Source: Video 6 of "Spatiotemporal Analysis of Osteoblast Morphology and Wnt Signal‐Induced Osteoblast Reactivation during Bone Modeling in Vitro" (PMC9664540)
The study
The authors culture primary calvarial osteoblasts from newborn mice under differentiation conditions so that they form bone nodules, image the same living regions by two-photon microscopy, and test what stimulating Wnt signalling does to differentiated cells.

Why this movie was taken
It belongs to the long-term time-lapse imaging of long-term cultures treated with BIO (1 µM), a GSK3β inhibitor that activates Wnt signalling. The text cites Videos 5 and 6 together for the BIO-treated group; the file carries no treatment label, so it is not certain that this one is BIO rather than vehicle. Cells come from CAG-EGFP mice and express EGFP (green). Matrix collagen was imaged elsewhere by second harmonic generation; no separate colour for it is evident in the frame seen. After a title card, a single 3D rendering in a white box is shown from the side (z up). The clock is in hours, reading 66.640 h at the end; long recordings were taken every 30–60 min. No scale bar is visible.

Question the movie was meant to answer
Does the shape of differentiated osteoblasts on a bone nodule change over time after BIO is added, and if so, how?

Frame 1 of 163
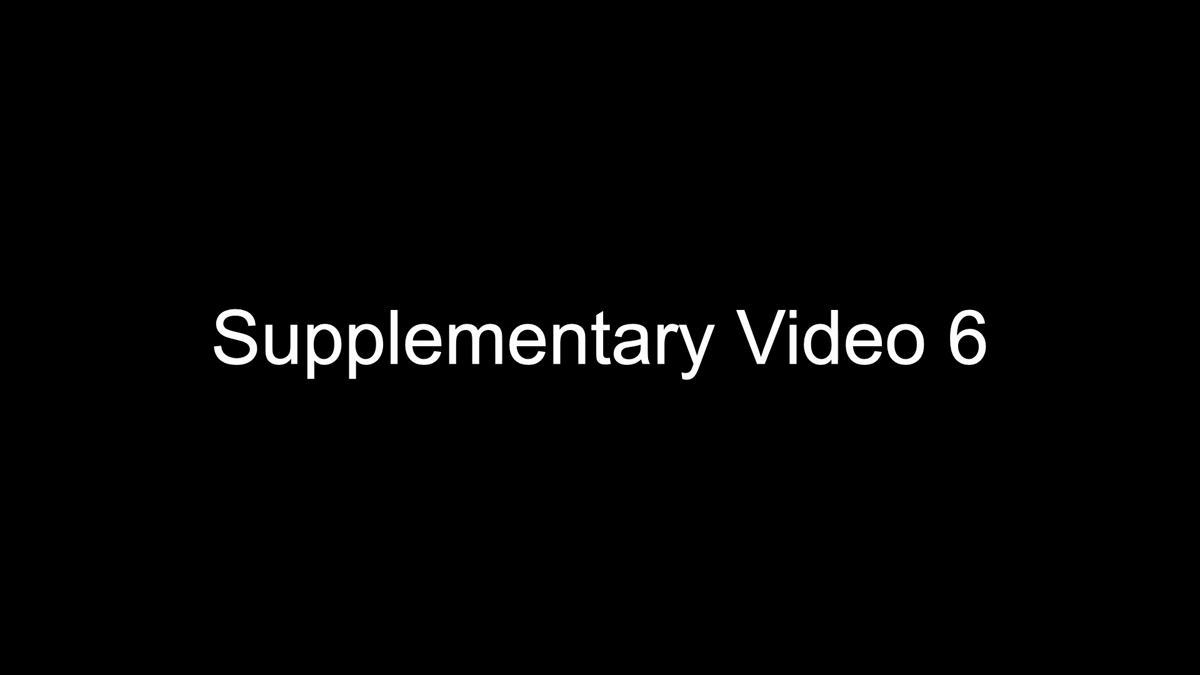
Osteoblasts from newborn mouse calvaria, cultured under differentiation conditions, gather into bone nodules, where they secrete type I collagen and help it mineralise. In bone, matrix-producing osteoblasts are typically plump or cuboidal, with abundant endoplasmic reticulum and Golgi, whereas quiescent bone-lining cells are flat. Cell height is therefore a plausible, though indirect, sign of activity.

The experiment asks whether Wnt signalling can reshape cells that have already differentiated. Normally GSK3β, within the destruction complex, phosphorylates β-catenin and marks it for degradation. BIO inhibits GSK3β, so β-catenin should accumulate and drive TCF/LEF target genes. Because GSK3β also regulates microtubules and β-catenin supports cadherin junctions, a shape change could come through transcription, the cytoskeleton or adhesion. This recording is probably of a BIO-treated culture, but the file does not confirm that.

EGFP, expressed from the broadly active CAG promoter, should fill the cells and reveal their form in side view. It reports neither Wnt activity nor collagen, so matrix production cannot be read from it directly.

The starting state of the osteoblasts is still unknown, since only the title card is showing; their height, packing and position on the nodule must be judged once the first rendering appears.

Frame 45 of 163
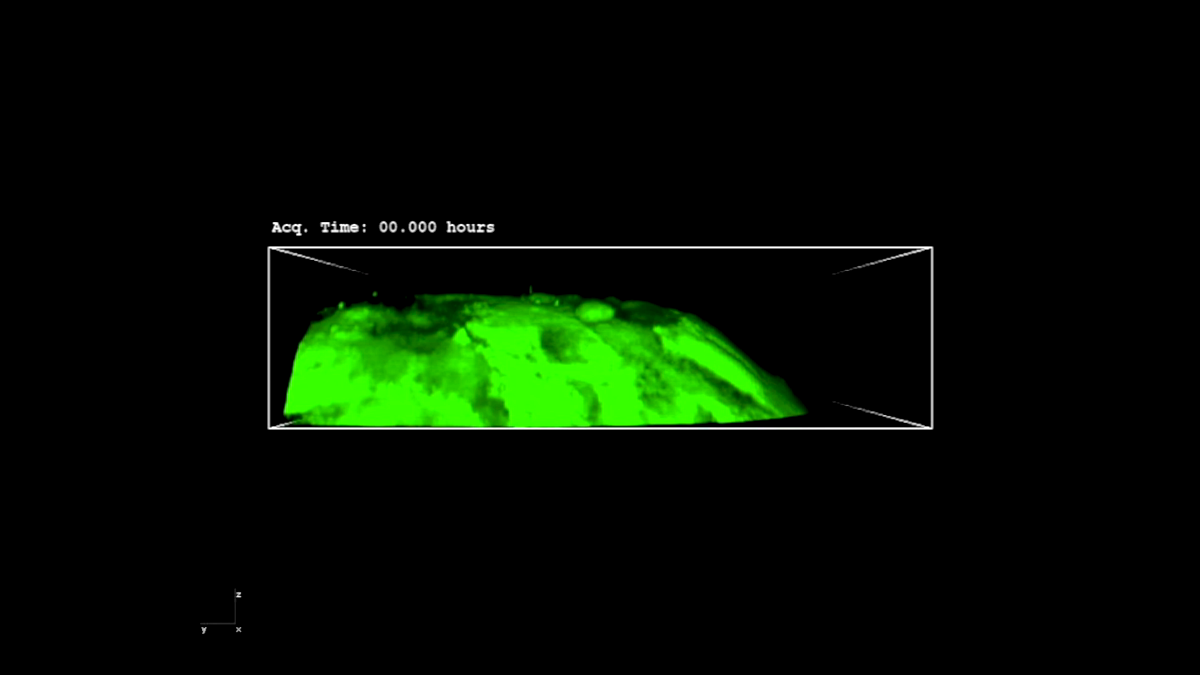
At time zero, the osteoblasts form a nearly continuous cover over part of a mound-shaped nodule, whose steep end is simply where the imaged volume cuts through it. Such a mound is probably built from layered cells and the collagen they have deposited, although EGFP shows only the cells. Most of the covering cells appear spread and flattened against the slope: the outline is smooth, with few individual bulges, and one long, narrow strip, probably one or more elongated cells, runs down the tapering flank. That resembles a lining-like layer more than a row of plump, cuboidal osteoblasts, but flatness alone does not prove low synthetic activity.

One oval body stands proud near the crest. It could be a rounded or dividing cell, a loosely attached one or a dying one; later behaviour should separate these. The dimmer patches, including a rounded one on the upper slope, may be thinner cells, gaps, underlying matrix or deeper cells not covered by the bright sheet. EGFP is saturated over nearly 40% of the visible nodule, hiding cell borders there, so surface relief is the better guide to shape. This is the baseline; no response can be judged yet.

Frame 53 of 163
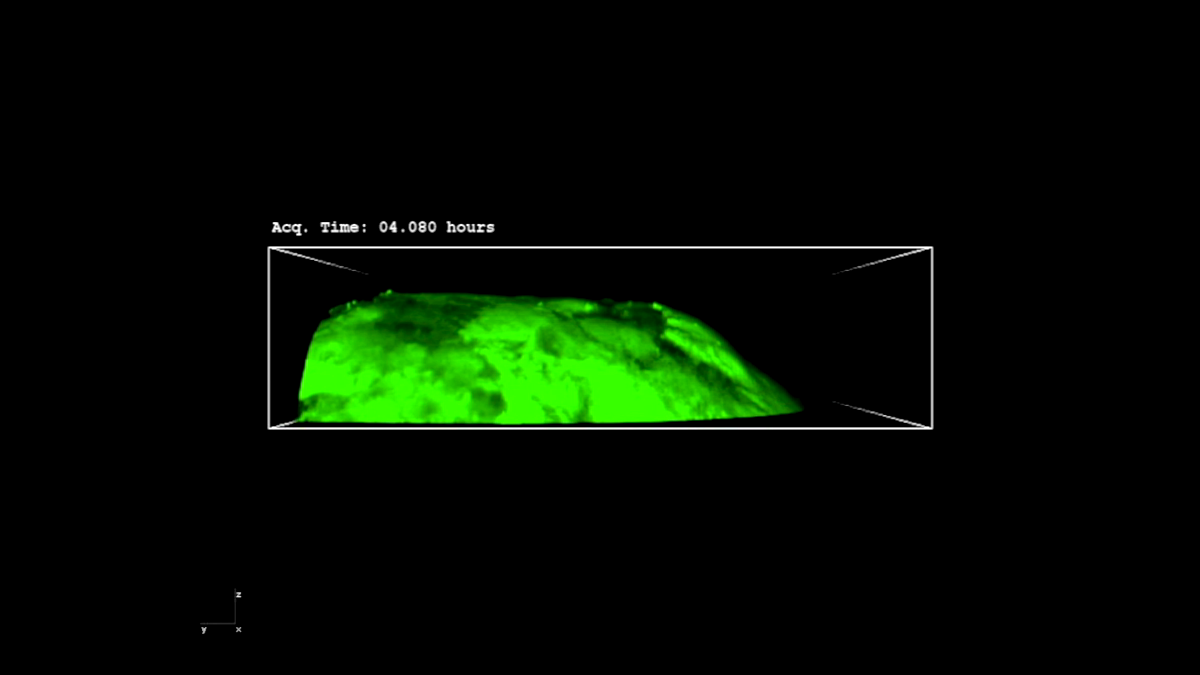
Over these four hours, individual surface cells rearrange while the nodule keeps its overall height and smooth dome, so the mound appears stable beneath a mobile cell layer. The oval body near the crest sinks steadily into the surface, leaving only a low patch by 4 h. This gradual change favours a rounded cell re-spreading, or slipping beneath or behind neighbours, over sudden detachment. No pair of daughters appears, so division is unsupported, and slow shrinkage of a dying cell remains possible.

On the tapering flank, the broad strip gives way to several narrow, roughly parallel strands, suggesting a group of elongated cells rather than one. They probably slide and remodel their actin and adhesions along the slope, although fading saturation may also reveal borders that were hidden.

There is no general shift toward taller, plumper osteoblasts. These local movements could be ordinary motility, and without a control they cannot be attributed to Wnt activation.

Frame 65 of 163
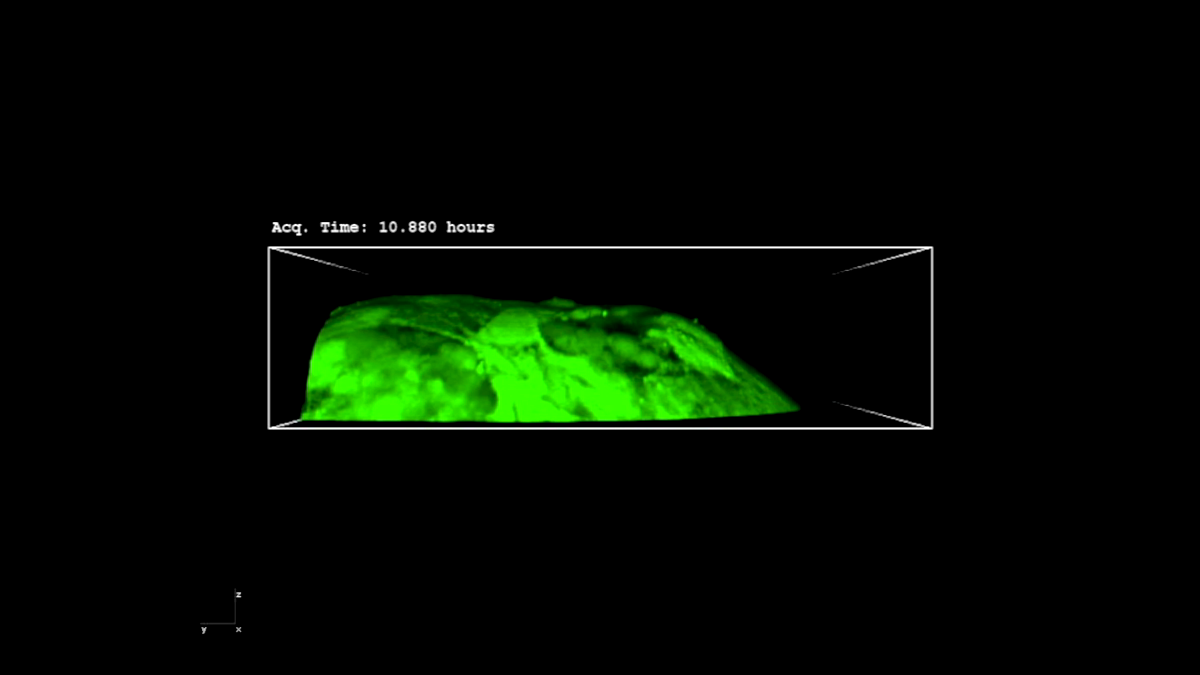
The cover over the nodule is becoming less sheet-like, with several of its cells or cell clusters showing a rounder, more distinct form. By about 6 h two oval bodies lie side by side on the upper slope, the dimmer one where a dim patch already lay at time zero beside the bright sheet. The broader one breaks up at 7–9 h, and by 10.2 h a smaller oval stands apart with dark gaps around it. Emergence from a patch that was already there suggests that the sheet is withdrawing from deeper or dimmer cells; the later separation could equally be cells drawing in their own edges and thickening through actomyosin contraction. A neighbouring bright patch looks like a smooth mound by 10.9 h, but falling saturation may be revealing shading that was hidden, so its bulging is less certain.

On the far flank the elongated strip contracts and then recovers: between 4.8 and 8.2 h it shortens by about a third, widens and turns ragged, and by about 11 h it is long and narrower again. Cells able to re-extend are probably alive and adjusting tension and adhesion rather than being lost. Thin strands now run from the bright region across the opposite shoulder, probably stretched processes or elongated cells under tension.

The nodule's overall height barely changes, so the remodelling is mainly superficial. This is the first local hint of plumper shapes, though neither Wnt activation nor matrix production can be inferred from it.

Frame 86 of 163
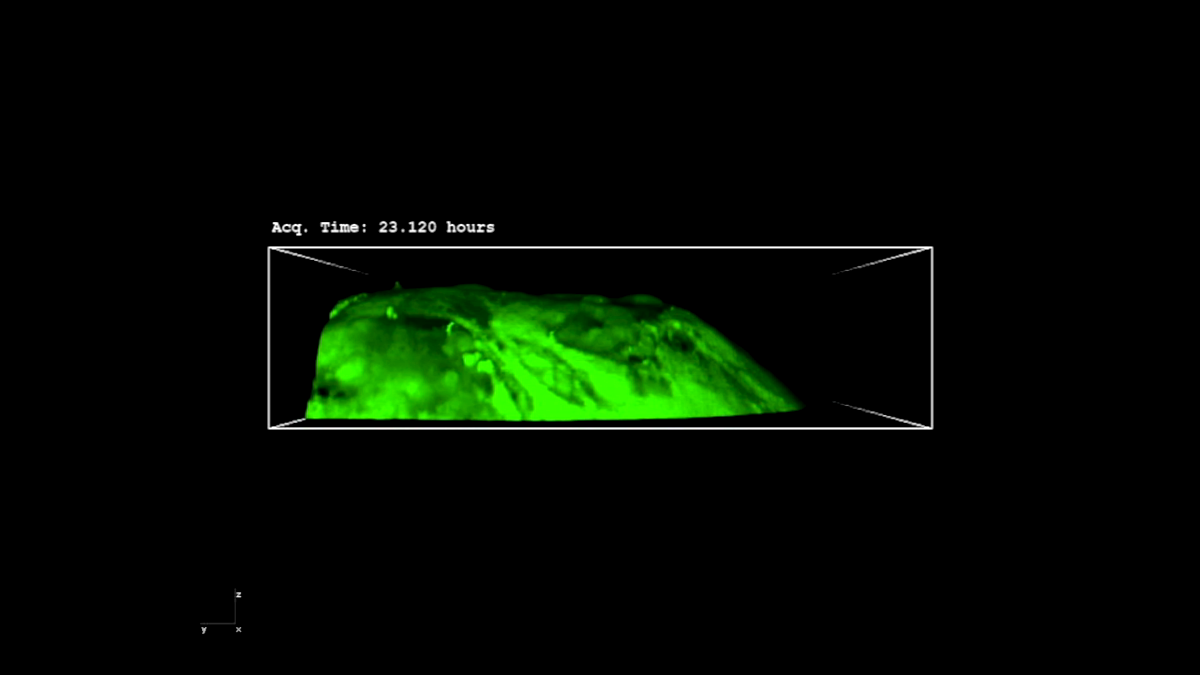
The surface osteoblasts are reorganising into an aligned, strand-like cover, and the plumper shapes hinted at earlier do not last. The smooth mound blends into the slope by about 15–17 h, and the oval bodies become slanted and blurred, merging by 21 h into a broad, smooth patch. They have probably re-spread or been covered by neighbours, so that rounding now looks like a transient local event. On the flank, the bright sheet splits along oblique slits into long strands running from the crest toward the foot. Cells there are probably elongating along shared tension or aligned collagen, which EGFP cannot show.

Small bright knobs appear beside the strands from about 13–15 h and are larger by 23 h. The far-flank strip stays long and becomes thin until about 17 h, then from 19 h breaks into a granular patch around a dark gap, suggesting retraction or local cell death.

Low bulges appear on the crest outline from about 15–19 h, probably single cells or small groups standing slightly higher. The crest as a whole does not climb steadily: the outline steps up and down together by about 2–4% of the nodule's height between recordings, as focus drift would produce, so neither matrix growth nor general cell thickening can be read from it. A Wnt effect remains unproven.

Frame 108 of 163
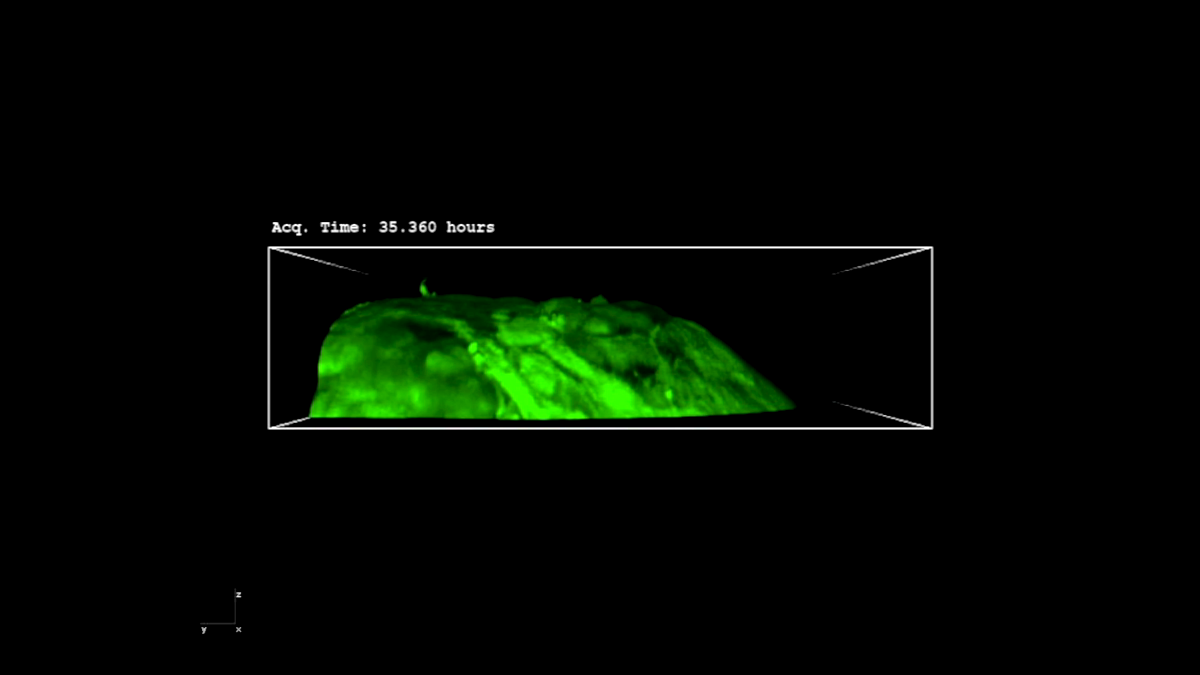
Rounded cells or small clusters are re-emerging on the upper slope, and this time some relief persists. Two oval bodies become distinct in the hollow by about 25 h. One brightens by 27–29 h, and two or three bordered mounds remain by 33–35 h, when low domes also show along the crest above them. They may be osteoblasts drawing in their edges and thickening, or underlying cells uncovered as their neighbours withdraw. My earlier view that rounding was only transient was therefore too strong.

The flank strands stay aligned but separate more clearly, with an oval body between them, so elongated and plumper forms coexist. Falling EGFP signal sharpens these borders but would not by itself produce the mounds. Farther down, dark gaps widen from about 31 h and a thin, branching process stands out by 33–35 h, suggesting that the cover is pulling apart locally.

The outline as a whole still shifts up and down together between recordings, as focus drift would make it, so no growth or settling of the nodule can be claimed. Rounding is patchy, and a Wnt response is still unproven.

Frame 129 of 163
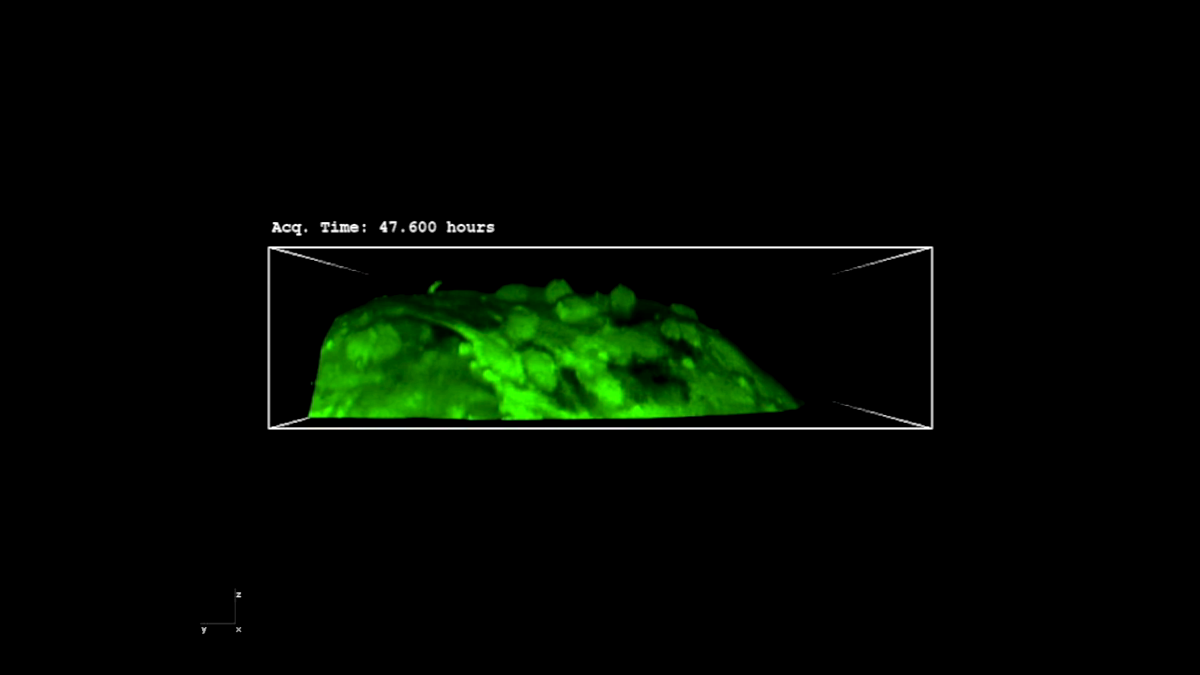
Rounding has spread across the nodule, and osteoblasts that lay within a smooth cover now stand up as separate, plump bodies. One or two bulge clearly from the crest at about 39 h and look lower at 41.5 h. A row of domes follows from 42 h, and by 47.6 h rounded or angular bodies dot the crest and upper slope. Only the part of the crest carrying these bodies rises, by roughly a tenth of the nodule's height, while the neighbouring shoulder does not, so this is local cell relief rather than focus drift. The crest bodies are similar in size, suggesting mostly single cells, probably drawing in their margins as cortical tension rises and junctions or matrix adhesions loosen. A large oval on the opposite shoulder is about twice as wide and could be a nearer cell or a small cluster.

The flank strands shorten and break into clumps, while the dark gap beside them widens, so elongated cells are probably retracting too. A withdrawing overlying layer could still be uncovering some bodies.

The late, broad change would be compatible with a slow, transcription-dependent Wnt response, but gradual light damage, culture ageing or loosening from the matrix could also round cells at this stage. Most bodies keep EGFP and intact outlines, which argues against widespread lysis but does not establish matrix-producing activity.

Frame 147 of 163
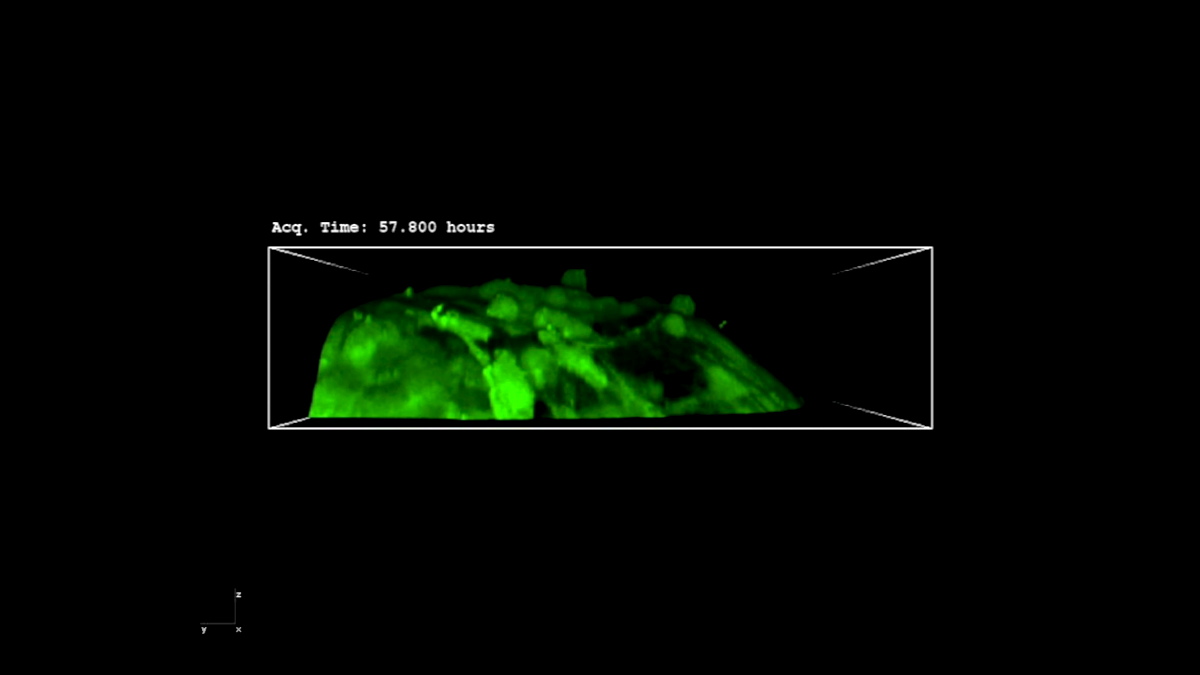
The nodule's cover is now pulling apart into separate plump bodies, tethers and gaps. A broad, sheet-like cell or group on the upper slope has a ragged, beaded edge by 48–50 h. It then narrows in place, tapering at one end at 51.7 h and ending by 52.4 h as a smooth oval body about a quarter shorter, with a larger dark hollow beside it. This stepwise narrowing suggests that at least this cell drew in its own margin, leaving beaded remnants along its former edge, although a layer sliding off an already rounded cell would look similar.

Thin branching strands cross the hollow by 54–56 h, probably processes still anchored at their ends. The main flank strand, continuous until 55.8 h, narrows by 57.8 h to a thin tether between an upper rod and a blocky lower mass, suggesting that tension has outpaced adhesion.

Rounded bodies persist on the crest for hours, but one rises until it barely touches the surface; by 56–58 h the top of the imaged volume cuts it off, so its full height is unseen. Near it, a cell turns spiky, then granular at about 54–56 h, perhaps blebbing, and is a smooth, rounded body again by 56.4 h. Recovery argues against death of that cell, and short recordings from the same study show rounded nodule cells blebbing while staying intact for a minute. Lasting plumpness could fit a Wnt response, but the retraction and loosening leave stress as an alternative.

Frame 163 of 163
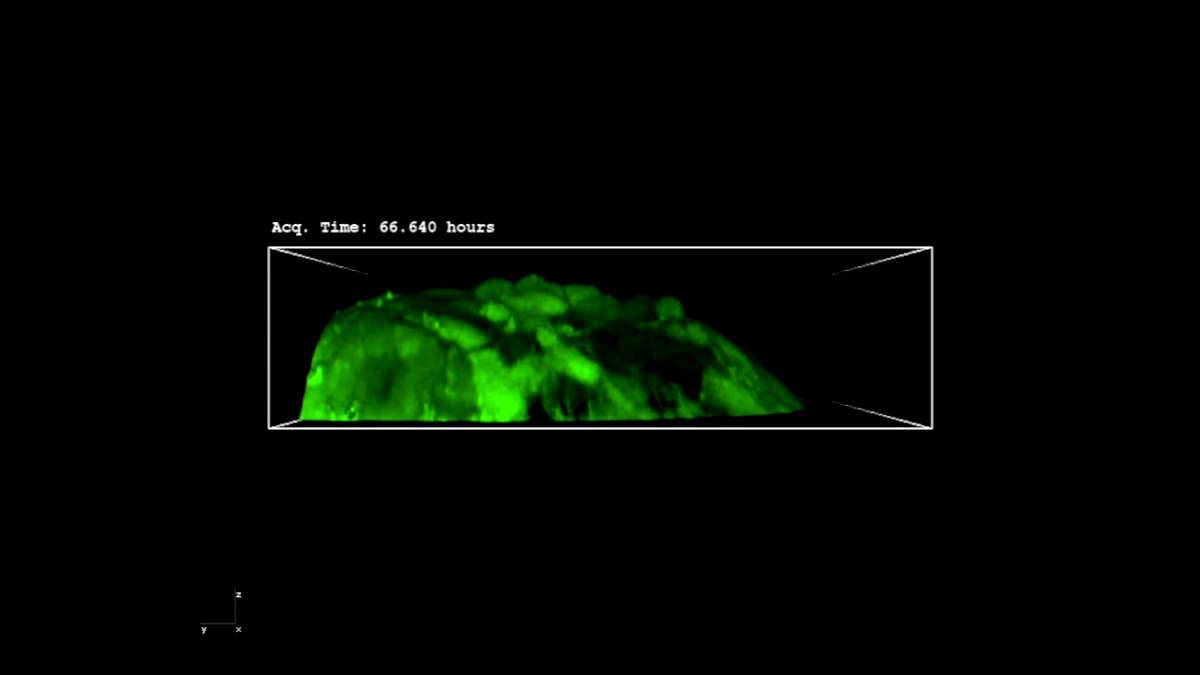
The osteoblasts on the crest now pack into a cobblestone-like cluster of plump cells, so rounding here ends in closer association rather than widespread shedding. The raised body sinks between 58.5 and 59.8 h and is no longer separate at 60.5 h, when a row of domes lines the crest. By 64–67 h these are broad, abutting mounds with narrow dark borders. The crest outline is only about half as knobbly as at its peak, so cells that stood up as separate balls have probably lowered and broadened against one another, keeping some thickness without staying round. The raised body probably resettled among them, although loss cannot be excluded.

On the flank, the thin tether does not snap. The lower mass widens upslope and from about 64 h bridges to its neighbour, suggesting re-spreading and renewed contact. A brief spiky protrusion on the upper rod and the persistent dark hollow show that remodelling and gaps continue.

Overall, a smooth, flattened cover has become a mixed one with plump cells still on the crest. A Wnt-driven shape change is possible, but without a confirmed treatment, control or collagen signal, neither its cause nor increased matrix production is established.

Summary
Osteoblasts cover a bone nodule as a living layer whose shape depends on cortical tension, cell–cell junctions and matrix adhesion. GSK3β inhibition could alter these through β-catenin or microtubules, but EGFP shows only cell form. From 0–4 h the cells made a smooth, mostly flattened cover, and one raised body sank back into it. Oval bodies showed locally at 6–11 h, while a flank strip contracted and re-extended; the ovals largely subsided by 15–21 h, and flank cells formed aligned strands by 23 h. Rounded bodies re-emerged at about 25–35 h, then spread across the crest and upper slope between 39 and 47.6 h, raising that part of the crest by roughly a tenth of the nodule's height. From 48–58 h a sheet-like cell or group narrowed to a plump body, and a flank strand thinned to a tether. By 64–67 h plump cells abutted one another on the crest, lower and broader than at their peak, while the flank partly re-bridged beside a persistent dark hollow. The nodule kept its overall form, so the change was mainly in its surface cells, probably combining true rounding with uncovering of deeper cells.

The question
Partly. Shape does change over time: the smooth, flattened cover at 4 h (frame 53) becomes strand-like at 23 h (frame 86), bears many separate plump bodies at 47.6 h (frame 129), and ends with abutting mounds on the crest at 66.6 h (frame 163). The direction is toward plumper cells, but only regionally and with partial flattening at the end; flank cells remain elongated or irregular. Because some bodies may have been uncovered, and few cells could be followed, the movie cannot show how many osteoblasts themselves changed shape. Without a confirmed treatment, a matched vehicle movie or pre-treatment frames, it cannot attribute the change to BIO, and it says nothing about matrix production. The companion recording cited for the same treatment keeps a mostly sheet-like cover past 50 h, with only some bulges and gaps by 58.8 h, so the change is not uniform. BIO is also not purely a Wnt activator: in human mesenchymal cells it has been linked to JAK/STAT inhibition [PMC13025603], and it was toxic to mouse embryonic stem cells below 1 µM [PMC4008422], though not to the human cells at 0.3–3 µM.

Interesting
First, early rounding reversed, whereas after about 39 h the crest stayed plump even as its separate balls settled into broader mounds. Osteoblasts may need slow transcriptional or adhesive changes to hold a plump shape; moderately sure of the pattern, unsure of the cause. Tracking sparsely labelled cells with a TCF/LEF reporter, with BIO washout and vehicle controls, would test this.

Second, crest cells became plump while flank cells formed strands and tethers. Nodule curvature or collagen alignment may direct tension differently; fairly sure of the regional contrast, speculative about the mechanism. Collagen second harmonic imaging, laser cutting of strands and myosin inhibition could test it.

Third, a dark hollow opened and persisted as the cover withdrew. It could be exposed matrix, local cell death or thin cells too dim to see, since EGFP also faded by nearly half; the hollow is clear, its nature is not. Collagen imaging, a membrane dye and a death marker, plus a low-exposure control for light damage, would separate these.

